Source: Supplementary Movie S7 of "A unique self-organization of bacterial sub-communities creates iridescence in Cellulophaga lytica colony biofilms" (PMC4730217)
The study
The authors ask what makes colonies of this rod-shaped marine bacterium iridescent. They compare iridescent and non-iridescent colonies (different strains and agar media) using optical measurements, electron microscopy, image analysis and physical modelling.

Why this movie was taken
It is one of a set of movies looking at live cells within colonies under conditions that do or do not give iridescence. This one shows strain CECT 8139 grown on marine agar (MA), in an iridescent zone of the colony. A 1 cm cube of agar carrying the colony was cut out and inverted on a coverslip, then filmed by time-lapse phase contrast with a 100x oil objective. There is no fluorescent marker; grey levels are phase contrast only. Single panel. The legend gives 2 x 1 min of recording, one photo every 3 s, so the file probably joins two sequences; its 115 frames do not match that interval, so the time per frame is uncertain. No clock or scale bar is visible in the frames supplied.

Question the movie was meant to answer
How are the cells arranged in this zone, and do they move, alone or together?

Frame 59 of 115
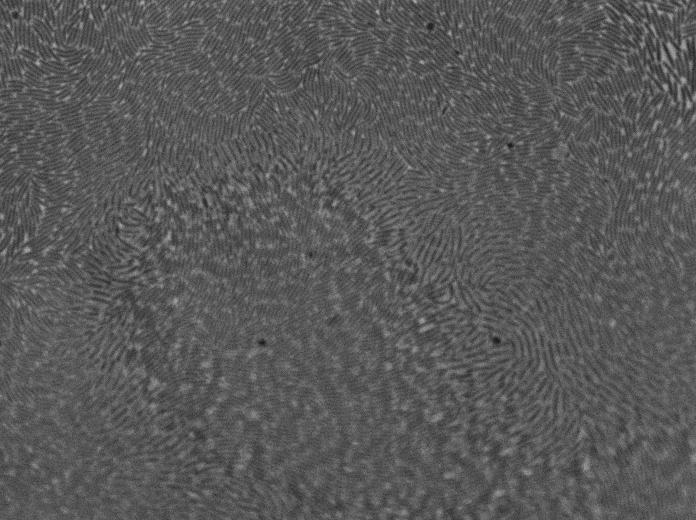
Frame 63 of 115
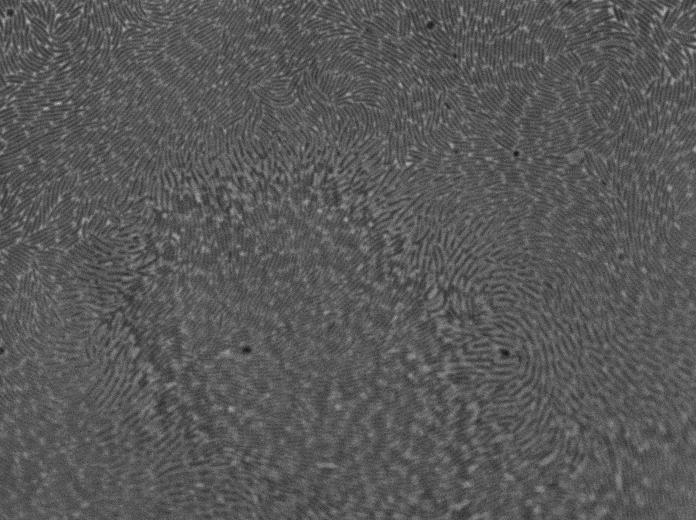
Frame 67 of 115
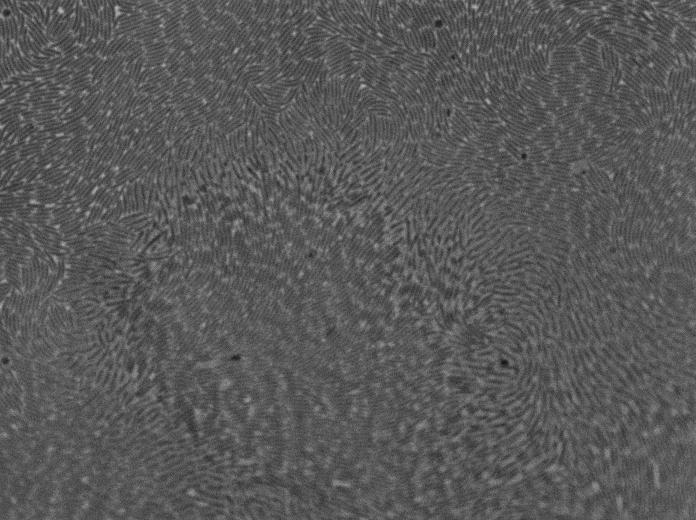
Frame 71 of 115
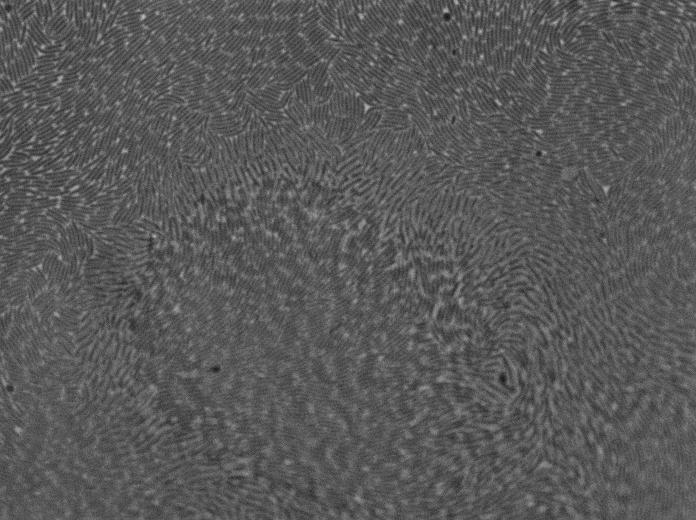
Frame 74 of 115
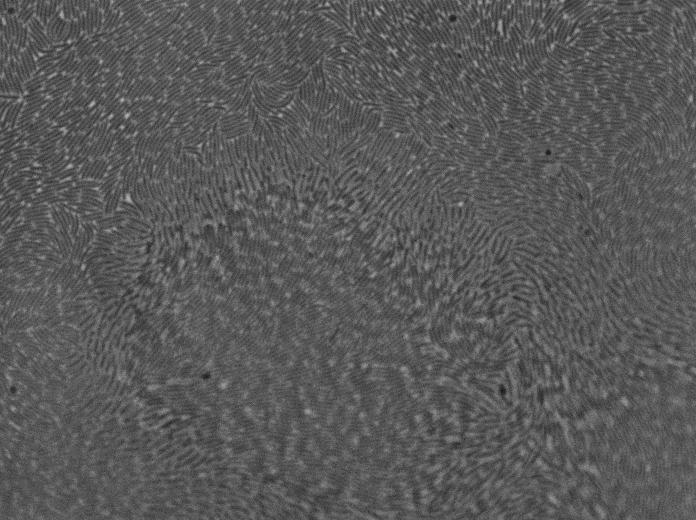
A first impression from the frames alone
A tracer speeds up abruptly as it crosses the arch boundary. The arch body creeps left and down for about 28 frames, then becomes darker and visibly elongated at the left shoulder near frames 88-89 and runs several times faster afterwards. The increase coincides with crossing the high-contrast band, so the boundary may separate mechanically different zones, for example a slow interior and a fast layer near the coverslip. The alternative is that the body is a gliding cell or was released from an adhesion. The left-margin body, close to its path, meanwhile moves the other way, so the fast zone is narrow or lies at another depth.

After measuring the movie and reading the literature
A speck leaves a slow raft and speeds up
In a live iridescent bacterial colony, one small dark speck that had drifted at the speed of the slow cells around it suddenly ran nearly five times faster at the edge of that slow patch, while five other tracked specks in the same movie showed no such lasting run.

Cellulophaga lytica colonies are packed sheets of gliding rods. In the second half of this movie an arch-shaped region is bordered by a high-contrast band of rods, and dark specks act as accidental tracers.

The speed change is real, but it is one event: 1 of 6 tracked specks made a sustained run. The speck inside the arch moved about 4 px per frame for 29 steps, 9.7 px at 88-89, then about 19 px for ten steps until it left the field. The other five did not jump then, so drift or splicing cannot explain it. If the frame is the full camera field at half size, 19 px is about 2.5 um; at 3 s per frame that is 0.8 um/s. Scale and interval are inferred.

What changed was coupling to the neighbours. Before frame 88, speck and surrounding texture agreed within 3 px in 24 of 28 measurable steps. At 89 the neighbours moved 5 px and the speck 18 px; the cells behind kept the slow flow at 89 and 90. An injected-shift control shows that a rigid fast stream on all sides would have been detected. The weakness is that only 2 of 12 ring steps from 88 on were measurable, so most of the run's surroundings are unknown, and in two other tracks mismatches were frequent (upper right 25 of 42 agree, late body 2 of 6).

The first reader's two mechanical zones are half supported. A slow coherent interior is seen. A uniform fast exterior is contradicted: the left-margin speck, close to the same path, moved slowly with slow neighbours in 14 of 18 measurable steps. A narrow stream or another depth is not excluded, and a late speck did take two fast steps at 113-115.

The likeliest cause, about even odds, is pick-up by one or a few gliding rods. A companion lies ahead at 86-88, and the speck darkens, stretches and runs roughly along local rods. None of this identifies a towing cell. A self-propelled cell turning flat, or a local stream, remains possible. Evidence that nearby rods reach this speed is absent in the lower left and only partial in the upper left.

Other movies give 0 repeats in 4 and almost no test. The paper's text, Figs 2-4 and movie legends show nothing like it. Hitchhiking on C. lytica is published, and there beads in C. lytica alone did not disperse, which counts against simple cargo. What is left as new is modest: one speck released from a slow patch. Dilute fluorescent beads with sparse labelled cells, imaged in z across such an edge, would decide it.

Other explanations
1) The body is itself a gliding cell that tilted flat, about 25%. For: elongation, 2.4x darkening, curving path, cell-like speed. Against: round again by 97 while still fast; 24 of 28 steps before were passive. 2) A local fast stream or layer outside the arch (the first reader's idea), about 20%. For: texture ahead is decorrelated, which a fast or thin layer could give; the 93-94 matches; the late body's two fast steps at 113-115. Against: the left body, close to the same path, moved 1-7 px/frame and agreed with its slow neighbours in 14 of 18 measurable steps (4 disagreed), so the exterior is not uniformly fast; the late body spent most of 92-109 at 1-9 px/frame at or beyond the band; 5 of 6 bodies had no sustained run. 3) Identity swap or merger with the companion, about 4%: the path is continuous and nothing is left behind. 4) Focus, splice or stage artefact, about 1%: no other body jumps at 88-90.

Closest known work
Nearest: PMC12376047 (opened, passages): C. lytica colonies carry non-motile Pseudosulfitobacter, and 0.5 um beads only when that partner is present. Same: particle transport by a gliding C. lytica colony. Differs: bulk dispersal over hours to days, no single-particle speed step. Its bead result counts against assuming that an inert speck is carried in a monoculture. PMC10434198 (opened, passages): Capnocytophaga gliding swarms move phages at the speed of single cells, 20.7 um/min, mostly by fluid flow. Same: cargo at cell speed. Differs: organism, mechanism, no release from a raft. PMC3531331 (opened, passages): same strain, fast gliding at edges, reversals, reduced motility in central parts. Same: slow and fast regions, but at colony scale. PMC6112710 (Shrivastava 2018): tried, not open. PMC6881698, PMC4613199, PMC7784876, PMC8481357: search abstracts only. Left as new: one speck, locked to a slow ordered patch, decoupling at its edge within two frames.

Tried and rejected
Window PIV: good in the interior; most outside vectors are low-correlation noise and are not used. Ensemble correlation of the lower-left zone: no peak above background at 59-96, weak slow flow (1,4) at 107-115, which speaks against a steady fast stream. Unmasked rod matching suggested a 15-20 px excess at 88-99 in the lower left; it vanished when templates near dark bodies were excluded. Coupling test on all six bodies: agreement 24/28 (arch, before 88), 14/18 (left), 27/30 (right), 43/47 (top), but only 25/42 (upper right) and 2/6 (late), so brief mismatches between body and texture are common in places and a single mismatch is weak evidence; the size and duration of the arch body's run are what stand out. Single large steps of bodies 6, 8 and 9 look like false links and were not counted.

